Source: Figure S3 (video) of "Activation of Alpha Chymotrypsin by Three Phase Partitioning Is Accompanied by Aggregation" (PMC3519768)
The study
The authors treat purified alpha chymotrypsin, a protease, by three phase partitioning (TPP): the protein is precipitated between a water layer and a t-butanol layer using ammonium sulphate, then redissolved and dialysed. They test what this does to the enzyme's activity, structure and state in solution. There are no cells in this movie.

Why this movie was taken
It is one of a set of nanoparticle tracking analysis (NTA) videos of untreated enzyme and of enzyme treated at different ammonium sulphate levels. This one is the 55% saturation preparation, passed through a 0.22 µm filter and viewed in a NanoSight LM10 chamber at 25°C; the text indicates it was in distilled water. Single panel, greyscale, no fluorescent label: bright spots are light scattered by particles too small to be imaged directly, so a spot's apparent size is not the particle's size. Size is estimated from the amplitude of Brownian motion; the lower detection limit is about 25–35 nm. Measurements lasted 10 s, but the frame interval and scale are not given, and many frames are repeats.

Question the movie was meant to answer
How do the light-scattering particles in this preparation move, and how uniform are they?

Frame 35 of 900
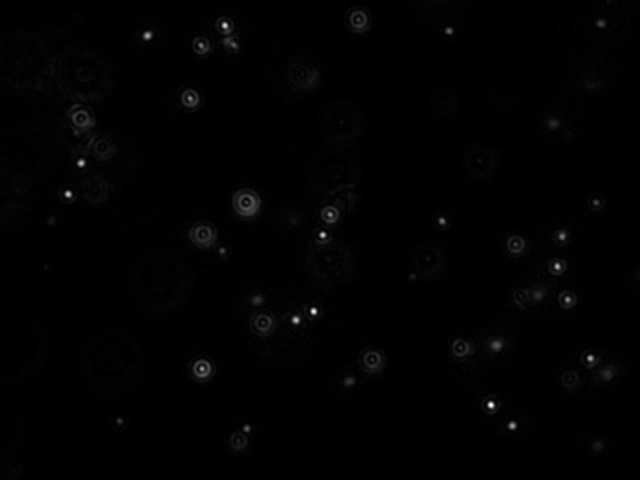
Alpha chymotrypsin is a serine protease of about 25 kDa, made of three disulphide-linked chains folded into a globule roughly 4–5 nm across. A single molecule therefore lies far below the 25–35 nm detection limit, so any spot seen here must be something larger, probably an assembly of many enzyme molecules, although unlabelled scatter cannot exclude non-protein particles. In TPP, sulphate and t-butanol strip water from the protein and force molecules together; redissolving and dialysis should reverse this, but some molecules may stay associated or reassociate. The movie probes that outcome: water molecules buffet each particle, and smaller particles diffuse faster, so their wandering reports hydrodynamic size.

At this moment the preparation holds several dozen discrete scatterers, dispersed through the water with no network or large clump. Detectable assemblies thus exist after filtration, having either passed the 0.22 µm pores or formed afterwards. Compact spots lie near the focal plane and ringed ones above or below it, so ring width reports depth, not size. Brightness varies even among compact spots, which hints at unequal sizes because scattering rises steeply with diameter, but depth and illumination also contribute. The few touching pairs may merely overlap in projection. One frame cannot show mobility, and free enzyme remains invisible.

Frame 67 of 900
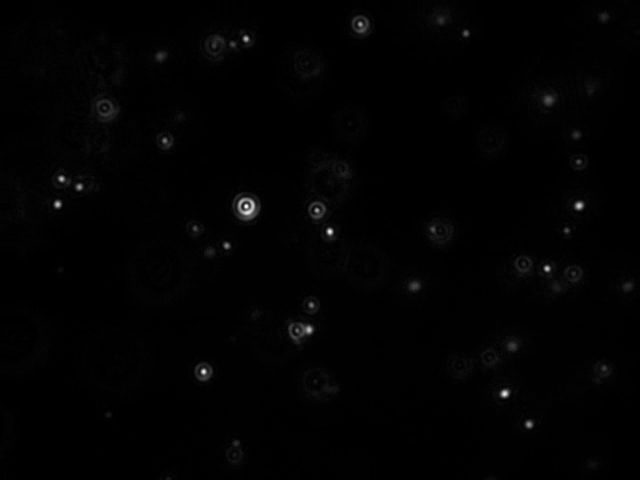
The scatterers are diffusing independently, as expected if each one is jostled by its own unbalanced collisions with water. Neighbours travel in different directions and by different amounts, and the movement they share is a small fraction of a single particle's step, so no flow carries them. The bright central particle and another below it end almost where they began, while a particle up and to the left of centre wanders several spot widths. Slow diffusion would fit larger assemblies, but equal particles also differ by chance over a short track, so this does not yet establish a size spread.

Just beside the central particle, two scatterers close up until they touch, then separate again. That supports projection overlap or brief contact, not lasting adhesion, and no growing clump appears.

The central particle flashes. It almost vanishes twice, each time returning within about four frames, and ends well above its starting brightness, while its rings keep the same width and its neighbours hold steady. Movement in depth would change the rings, so an irregular assembly turning between strongly and weakly scattering orientations is more likely. My earlier use of brightness as a hint of unequal sizes was therefore weaker than I suggested.

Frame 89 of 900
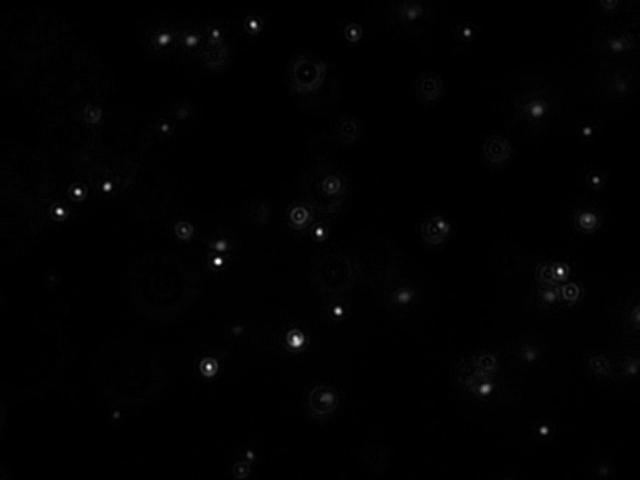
The preparation's brightest scatterer, near the centre, keeps flashing between strong rings and near-invisibility. It nearly drops out of view four times, returning in between with rings of unchanged width, and it is at its strongest between the first two drops. The spot stays close to the same place, so it does not diffuse away sideways or disperse. Movement in depth is a poor explanation, because thermal motion carries a particle only about a quarter of a ringed width in two frames, too little to cross focus and return so often. An irregular assembly tumbling through weakly scattering orientations fits better.

Below centre, a compact particle crosses a ringed one, appears on its other side and then overlaps it again. Their different focus suggests they pass at different depths, and close neighbours in Brownian motion often re-encounter, though weak attraction is not excluded. The just-separate particle above this pair moves well to one side, while the bright one to its left ends close to its start. Unequal steps persist, but a size spread remains unproven. Four particles crowd together in the right half without visibly fusing.

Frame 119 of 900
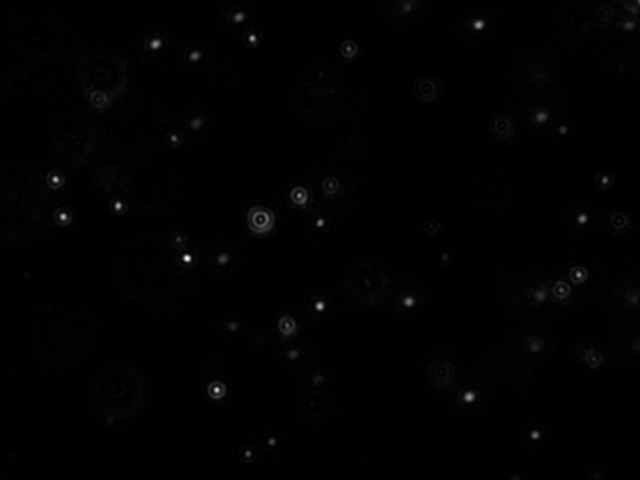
The preparation's brightest central scatterer recovers, so its near-disappearances were reversible and not breakup or dissolution. It stays almost in place while its rings brighten unevenly, almost fading out once and dimming again before they are strongest at the end. Ring width changes little, which fits an irregular assembly tumbling better than a change of focus. Its net shift since the start is about what an average particle here covers in that time, so its movement gives no reason to call it larger than the rest, and strong scattering alone could reflect shape or composition.

Close encounters continue to come undone. Below centre, the compact particle leaves its ringed partner and moves clear; the touching pair to the upper left also separates, and the crowd on the right loosens, with members still close. This argues against lasting adhesion in those pairs. Particles still move in differing directions, and no growing clump appears, so the assemblies seem to remain dispersed on this timescale.

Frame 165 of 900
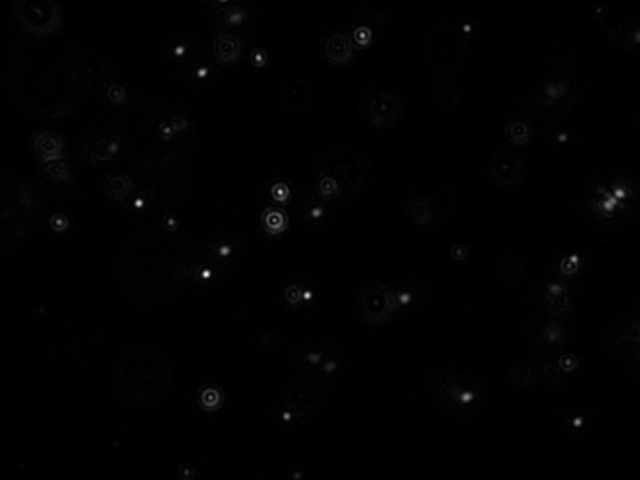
The preparation's brightest central scatterer flashes irregularly: it almost vanishes several times early on, climbs to its strongest, then dims and recovers repeatedly, while shifting by only about half its ringed width. Neighbours do not dim in step and the particle stays nearly in place, so uneven illumination, which I earlier kept as an alternative, now looks less likely. Changes of twofold or more between views two frames apart, with little sustained change in ring width, fit an irregular assembly tumbling in water, as rotational diffusion turns it through strongly and weakly scattering orientations. Shape is inferred, not resolved.

Near the right edge, two scatterers come together and end as a bright pair crossed by streaks, probably interference between their scattered light; whether they touch is unclear. The particle up and to the right of the central one meets its neighbour and separates, then ends just above the central one. Below centre, the ringed particle leaves its old compact partner, which drops behind as a faint spot, and closes on a different compact one above and to its right. Encounters thus remain frequent, but partners change and lasting adhesion is still undemonstrated.

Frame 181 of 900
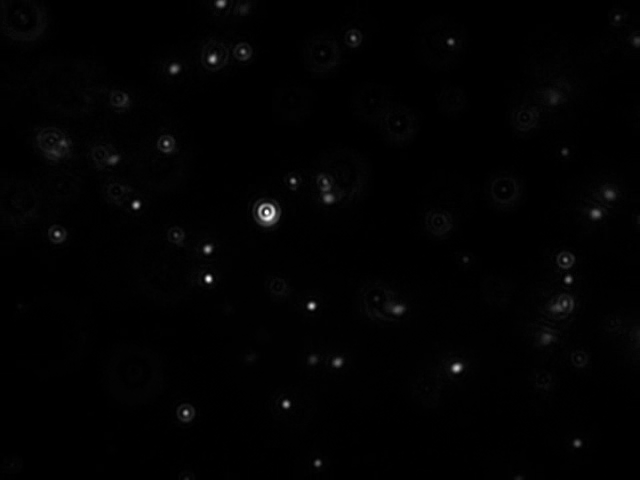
The preparation's close encounters keep dissolving, as expected if thermal motion outweighs any attraction between assemblies. The streaked pair near the right edge briefly shows as a single bright spot, stays crowded, then parts into two spots and loses its streaks, favouring interference between close scatterers over lasting contact. The compact and ringed particles below centre also separate, and the central particle's upper neighbour drifts off and dims. New overlaps form meanwhile, as a compact particle at upper left crosses a faint ringed one.

The central scatterer fades to near-invisibility, looking lopsided on the way, flashes back to full strength within about four frames, dims again and recovers, while barely moving. Tumbling of an irregular assembly still fits. Its visible rings are narrower when dim, probably because the outer rings become too faint to see, although depth may contribute. By contrast, the ringed particle at lower left wanders well over its own width while its rings narrow, probably diffusing toward focus. Mobility differs, but one short track each cannot measure size spread.

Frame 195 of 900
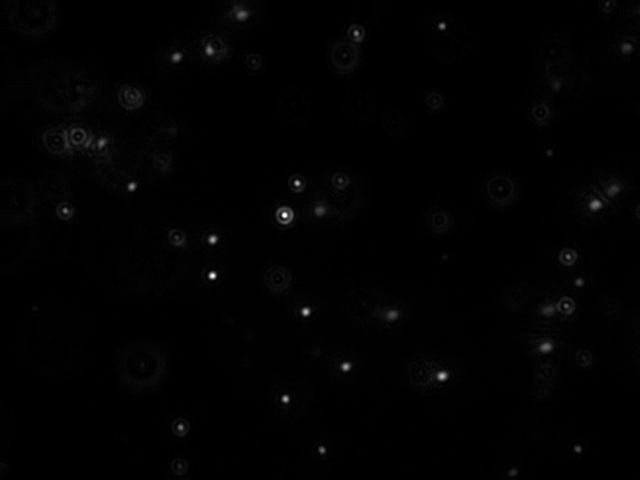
Brownian motion continues to disperse this preparation's close pairs. Two scatterers touching up and to the right of the central one part in opposite directions, and an overlapping pair near the right edge opens into a ringed and a compact spot, arguing against lasting adhesion. Meanwhile, three particles crowd together at upper left but remain distinguishable. The streaked pair higher on the right loses and regains its streaks while its two spots stay distinct, strengthening interference of their scattered light over contact.

The central scatterer collapses within two frames to a faint, lopsided smear, is back at full brightness two frames later, dims, flashes again and dims once more, shifting by about half its ringed width. Its neighbours stay bright, so tumbling of an irregular assembly remains likely. Its rings narrow or disappear as it dims, but swings of ninefold in two frames are far quicker than the gradual ring changes seen as other particles move in depth. Other ringed particles fade without recovering here, probably leaving the observed depth. No growing clump appears; the size spread remains unmeasured.

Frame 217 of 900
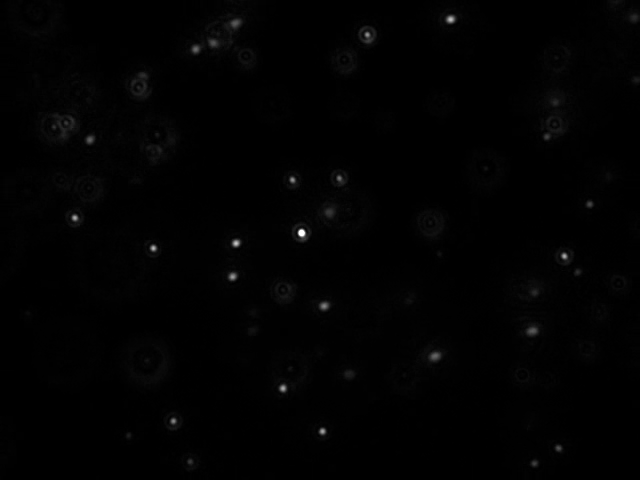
The preparation's brightest scatterer now travels: it moves down and to the right by slightly more than its ringed width, farther than in earlier intervals. Brownian displacement is random, so the same assembly can linger and then travel. It flashes to its strongest with a lengthened core, collapses within two frames, brightens at once and dips again before recovering. Because its rings stay weak even after the core recovers, it has probably also moved toward focus, a slower change on which the rapid flashes of tumbling are superimposed.

Encounters remain reversible. Two compact particles left of centre close to about half their spacing and then part again without merging, as do the two above the central one. The ringed-and-compact pairs near the top and at lower right also separate. Crowding persists at upper left, but the spots stay distinguishable. The formerly streaked pair loses brightness, one member nearly vanishing, probably by leaving the observed depth. No growing clump appears.

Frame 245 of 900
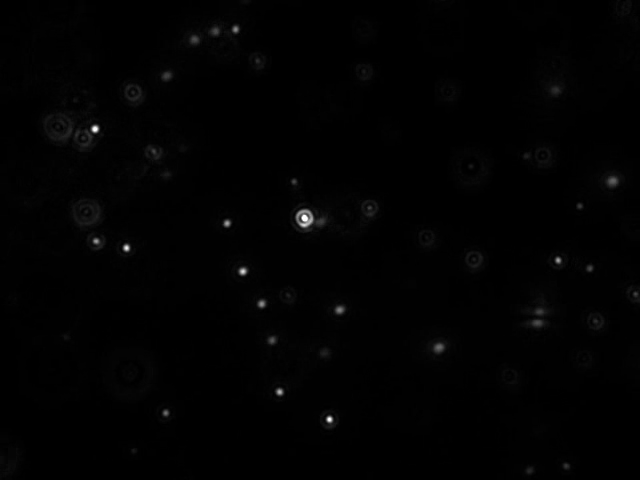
The preparation's assemblies keep dispersing while diffusing through depth, so the visible population turns over. Two faint scatterers below centre brighten into compact spots, probably entering the observed depth. One touches the ringed particle beside it, then parts. With three others they form a loose line, but their wide gaps and independent steps point to chance alignment, not a chain. The upper-left crowd opens into separate spots and the touching pair beneath it splits, while a compact particle farther left brightens against a ringed one, its contact unresolved.

The brightest scatterer collapses and recovers at least four times, most swings taking only two to four frames, and ends with strong thick rings. Tumbling still fits the flashes. Its rings' return means it has shifted away from focus again or that ring visibility partly follows brightness, so my earlier inference of movement toward focus is less secure.

At lower right, two scatterers draw together, merge into one blurred patch and reopen as a pair. Faint streaks lie between them even while they are apart, turning as the pair turns and strongest when they are close, which supports interference between nearby particles. No growing clump appears.

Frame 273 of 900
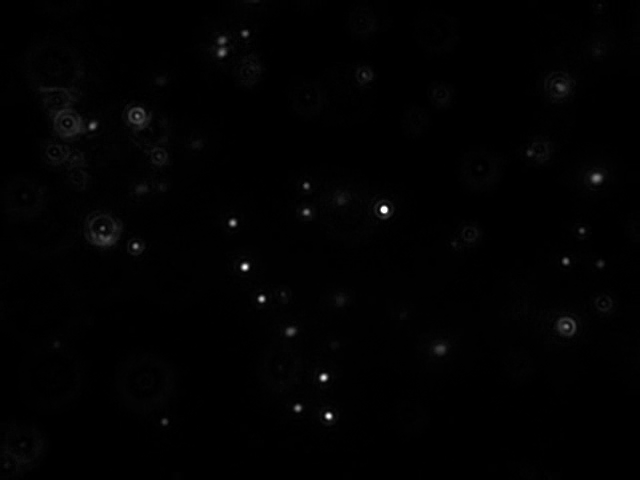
The preparation's assemblies keep trading places in depth. The brightest scatterer's right-hand neighbour brightens steadily from a faint ringed spot to a compact one and ends the strongest in view, as expected of an assembly diffusing into focus. The former brightest particle dims while a soft neighbour crosses its lower right, flares with thick rings, then loses them midway and keeps only thin ones even when its core is bright again, so it too has probably moved toward focus. It then drops to a faint spot within two frames, without rings widening, which still favours tumbling for the abrupt flashes.

Encounters continue to undo themselves: the streaked pair at lower right separates and its streaks vanish, further supporting interference, and the compact particle at upper left leaves its ringed partner before approaching it again. Two particles meet near the bottom and part. At left, a compact spot becomes lost within a ringed one, and whether they touch is unresolved. No growing clump appears.

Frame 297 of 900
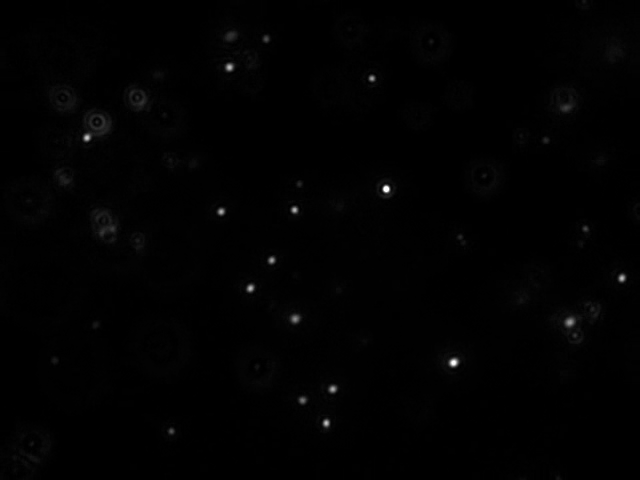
The contrast between the two central particles now strengthens the tumbling interpretation. The left one, formerly the brightest, flashes up with strong rings within about four frames, collapses, partly recovers, nearly vanishes and returns. Its right-hand neighbour stays bright throughout as it diffuses upward. Illumination flicker shared by the two is therefore unlikely, and an irregular assembly beside a more evenly scattering one would fit, although depth could still modulate the flashing one.

At left, where a compact spot had been lost within a ringed one, two overlapping ring patterns can now be distinguished, which favours projection overlap over fusion if these are the same particles. At upper left, the compact particle passes across its ringed partner to the lower left but remains close, so weak association is not excluded. A similar crowd forms at lower right. Elsewhere, particles sharpen near the right edge and above the centre, while another at right fades, continuing the turnover through depth. No growing clump appears.

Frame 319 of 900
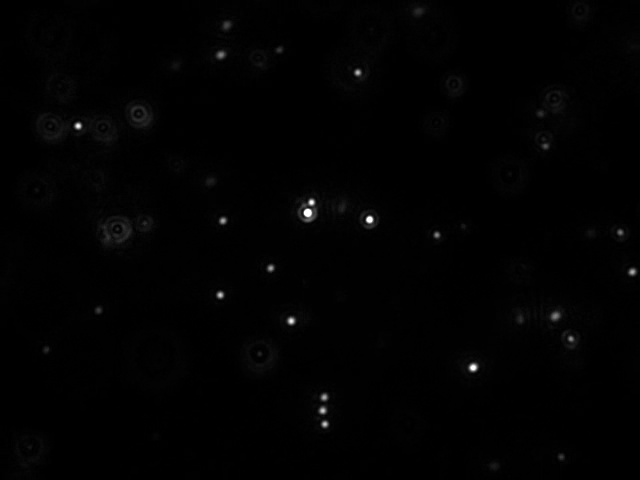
The preparation's clearest encounter so far undoes itself. Near the bottom, two of three compact scatterers converge until they briefly show as one brighter spot, then part, leaving three separate spots in a short line. Even complete overlap here is therefore neither fusion nor lasting adhesion; they probably crossed at slightly different depths.

The left central particle flashes up with strong rings, collapses within about four frames to a faint smear, then regains its rings and full strength. Its small upper neighbour does not dim with it and ends almost touching it, so tumbling of an irregular assembly still fits, with depth not excluded. The steady right-hand particle reverses its earlier upward path and moves down-left, as Brownian motion allows.

At lower right, streaks now appear between two spots that are clearly apart, again showing that interference does not require contact. The upper-left compact particle opens a gap from its ringed partner, weakening the case for association. No growing clump appears.

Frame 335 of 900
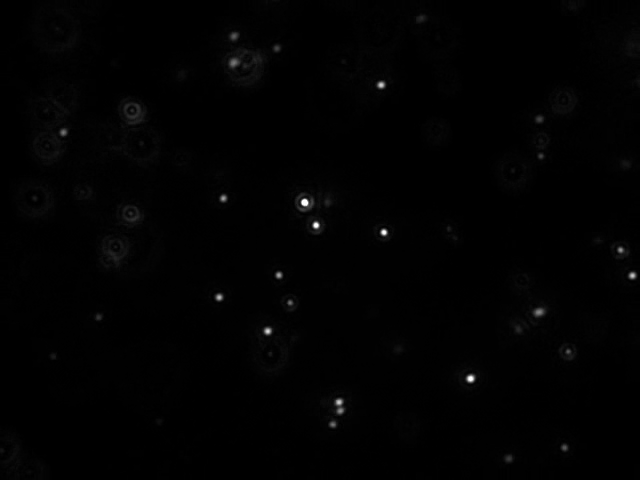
Thermal motion undoes an even tighter encounter in this preparation. The three compact scatterers near the bottom fold from a line into a triangle, crowd together and briefly form one bright spot, then reopen into three within about three frames. Had they bonded firmly, they should have stayed joined, so overlap at slightly different depths remains the likelier reading. Their repeated meetings fit ordinary re-encounter of neighbours, though weak, reversible attraction is not excluded. Such a summed spot also shows that brightness alone cannot identify a larger assembly.

The left central particle dims and quickly recovers while its small neighbour crosses it and emerges on the other side, then moves clear below. Tumbling still fits the dimming, but an overlapping neighbour can also create a lopsided outline, so lopsidedness is weaker evidence of irregular shape than I implied.

Below centre, a faint ringed particle appears and strengthens, probably entering the observed depth. Toward the top, a compact particle and a growing ringed one now overlap, their contact unresolved.

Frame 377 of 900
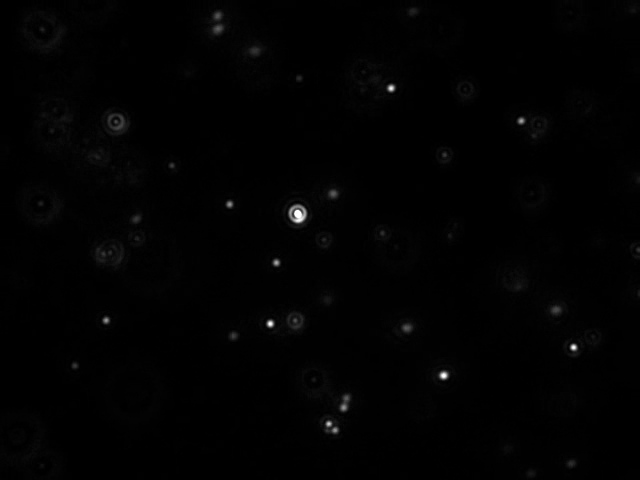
The preparation's visible population keeps turning over as its assemblies diffuse through depth. The previously steady particle right of the centre holds its brightness, then fades over about 20 frames into a faint ringed spot, while the central scatterer's lower neighbour fades into rings sooner. This gradual loss resembles drift out of focus. The central particle behaves differently: it collapses abruptly at least three times, each time back near full strength two to four frames later, dims once more and then ends with its strongest thick rings. Two kinds of dimming, slow with changing rings and abrupt without, thus occur side by side, which supports depth for the first and tumbling for the second. Meanwhile, a scatterer right of the bottom group brightens as a soft, nearly ringless blur; ringed and blurred particles probably lie on opposite sides of focus, though this is a guess.

Near the bottom, the touching pair opens and the three spots rearrange. Two lower spots merge briefly, then part, while a faint newcomer joins the upper one, leaving two close pairs. Such partner exchange argues against a firmly bonded cluster, but the continued crowding leaves weak, reversible attraction possible.

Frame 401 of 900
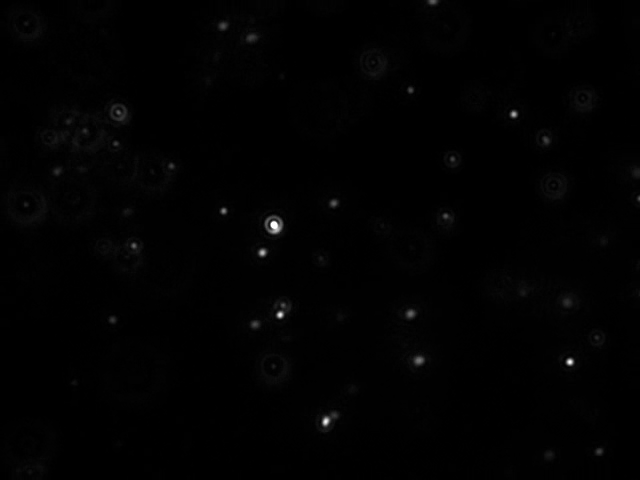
The preparation's most strongly scattering assembly keeps flashing at random. Its signal wavers several times, falls about tenfold within two frames to a faint spot, then regains full strength and rings within about four. Its lower neighbour stays bright, so flickering illumination remains unlikely, and no bright particle overlaps it, so interference with a visible partner does not explain the drop. Brightness that differs so much between views two frames apart shows a fast process, as tumbling should be: particles small enough for 0.22 µm pores should reorient in milliseconds. Such quick turning would average out within a long exposure, so either the exposures are short or this assembly is larger and slower to turn; the exposure time is not given, so this stays open.

Near the bottom, partners keep exchanging. The upper pair opens as one member fades away, and its other member briefly nears the lower two. Those two meet side by side, then end as one elongated spot with another touching it; adhesion is unresolved. Meanwhile the touching pair near the top parts, the compact particle at upper right leaves its ringed partner, and the compact and ringed pair below centre overlaps again, so most encounters still look reversible.

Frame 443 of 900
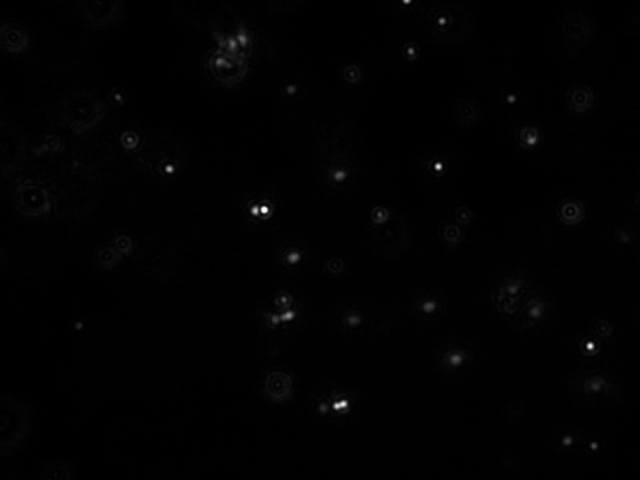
The preparation's assemblies gather into their tightest crowd so far, without clear evidence that they bind. Near the top, two scatterers converge, briefly look like one brighter spot, then reopen as several spots, and a ringed particle appears below by the end. Overlapping light from different depths probably creates the mottling: a similar mottled patch at upper left fades as its particles spread, so loose association at the top is possible but unproven.

Near the bottom, the elongated spot resolves into two well-separated scatterers plus a faint third before the bright two touch again. My unresolved adhesion there now looks more like re-encounter, although repeated return still allows weak attraction. The compact and ringed pair below centre stays close and gains another neighbour.

The central assembly collapses and recovers at least five times, usually within two to four frames, with no bright neighbour overlapping it, making interference from a visible partner unlikely. Its left neighbour stays visible throughout and ends touching it.

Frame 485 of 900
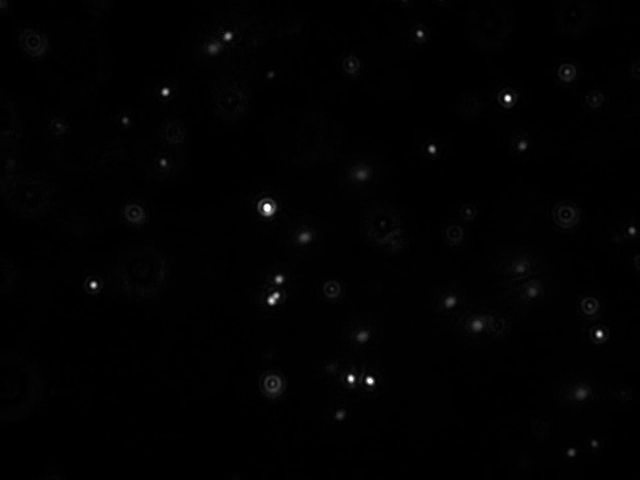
Thermal motion takes apart the preparation's tightest crowd. The mottled group near the top spreads over roughly 20 frames, eventually leaving two neighbouring compact scatterers and a faint ringed one below, so the loose association I allowed there now looks unlikely, and overlap at different depths explains the mottling better. Near the bottom, the touching pair parts, closes again and then opens to several spot widths, another reversible encounter.

The two remaining close groups are more informative. The central assembly's small companion shifts from its left to below it, then to its upper left, stands clearly apart, and finally merges with it in projection. Whenever the two can be told apart, the companion shines steadily while the assembly beside it fades to the companion's level or below and flares again, so whatever causes the flashing belongs to that one assembly. Below centre, the ringed member sharpens until all three scatterers share similar focus, yet they keep rearranging from triangle to row to line. Rigid bonding is therefore improbable, but similar depths make close approach more plausible, and their persistence leaves weak attraction possible alongside chance re-encounter.

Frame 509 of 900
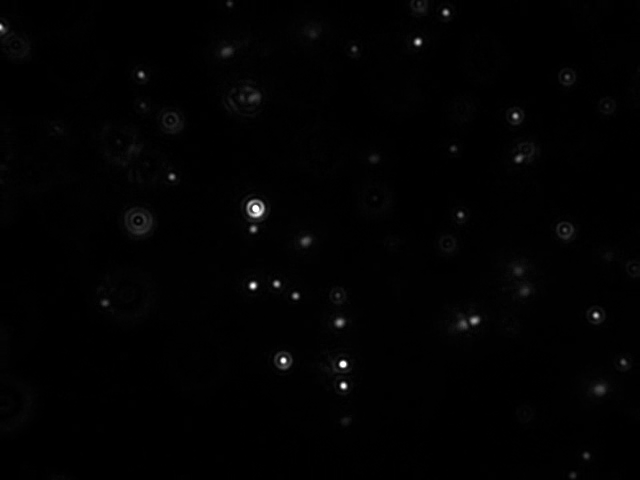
Thermal motion separates the trio below centre, the preparation's most persistent close group. Its touching pair opens by stages and all three scatterers end as distinct spots with clear gaps, despite staying in similar focus. The weak attraction I left open there is therefore less likely than chance re-encounter. The pair near the bottom likewise closes into one elongated spot, then parts and stays apart.

The central assembly's companion emerges below it, overlaps its rings once more, then separates. With the companion beside it the assembly can still be at its strongest, so its strength was not just summed light. It collapses three times to a faint smear or blur, recovering within about two frames each time and ending at full strength, while the companion shines steadily, again arguing against shared illumination flicker and for tumbling. The companion's long stay nearby keeps weak attraction possible here.

At upper left, a compact particle brightens and drifts across a faint ringed one, creating a mottled patch, which supports overlap over clumping. Two blurred scatterers at right converge, contact unresolved.

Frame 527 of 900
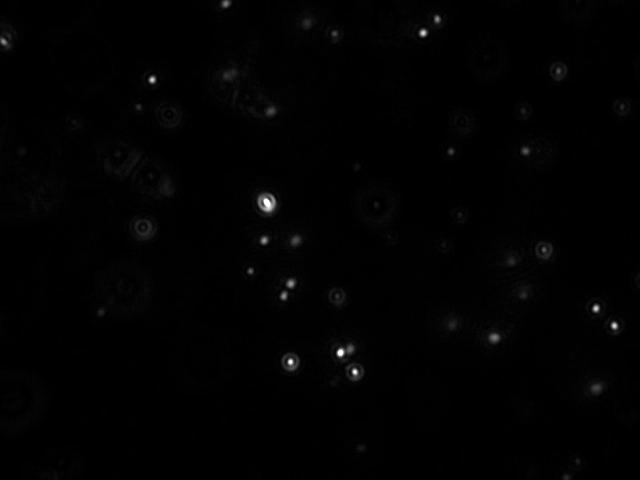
Thermal motion settles an encounter left open last time: the two blurred scatterers at right part steadily to several spot widths, with streaks in the open gap midway, so they had not bonded and interference again needs no contact. The mottled patch at upper left also opens as its compact particle drifts off the ringed one, confirming overlap.

Partner exchange continues. Near the bottom, the upper of two neighbours leaves the lower and meets a softer particle descending from above, contact unresolved. Of the former trio below centre, two swing around and close up again while the third loses about three quarters of its light over six frames, without rings widening. This single, smoother fade is slower than the central assembly's abrupt swings, so it could be a shift in depth or illumination.

That assembly dims over about nine frames, flashes, weakens and brightens again, ending with an oblique, lengthened core. Because its companion is now clearly apart, a visible neighbour cannot explain this; irregular shape gains some support, though a hidden overlapping particle remains possible. The companion's departure weakens the case for attraction.

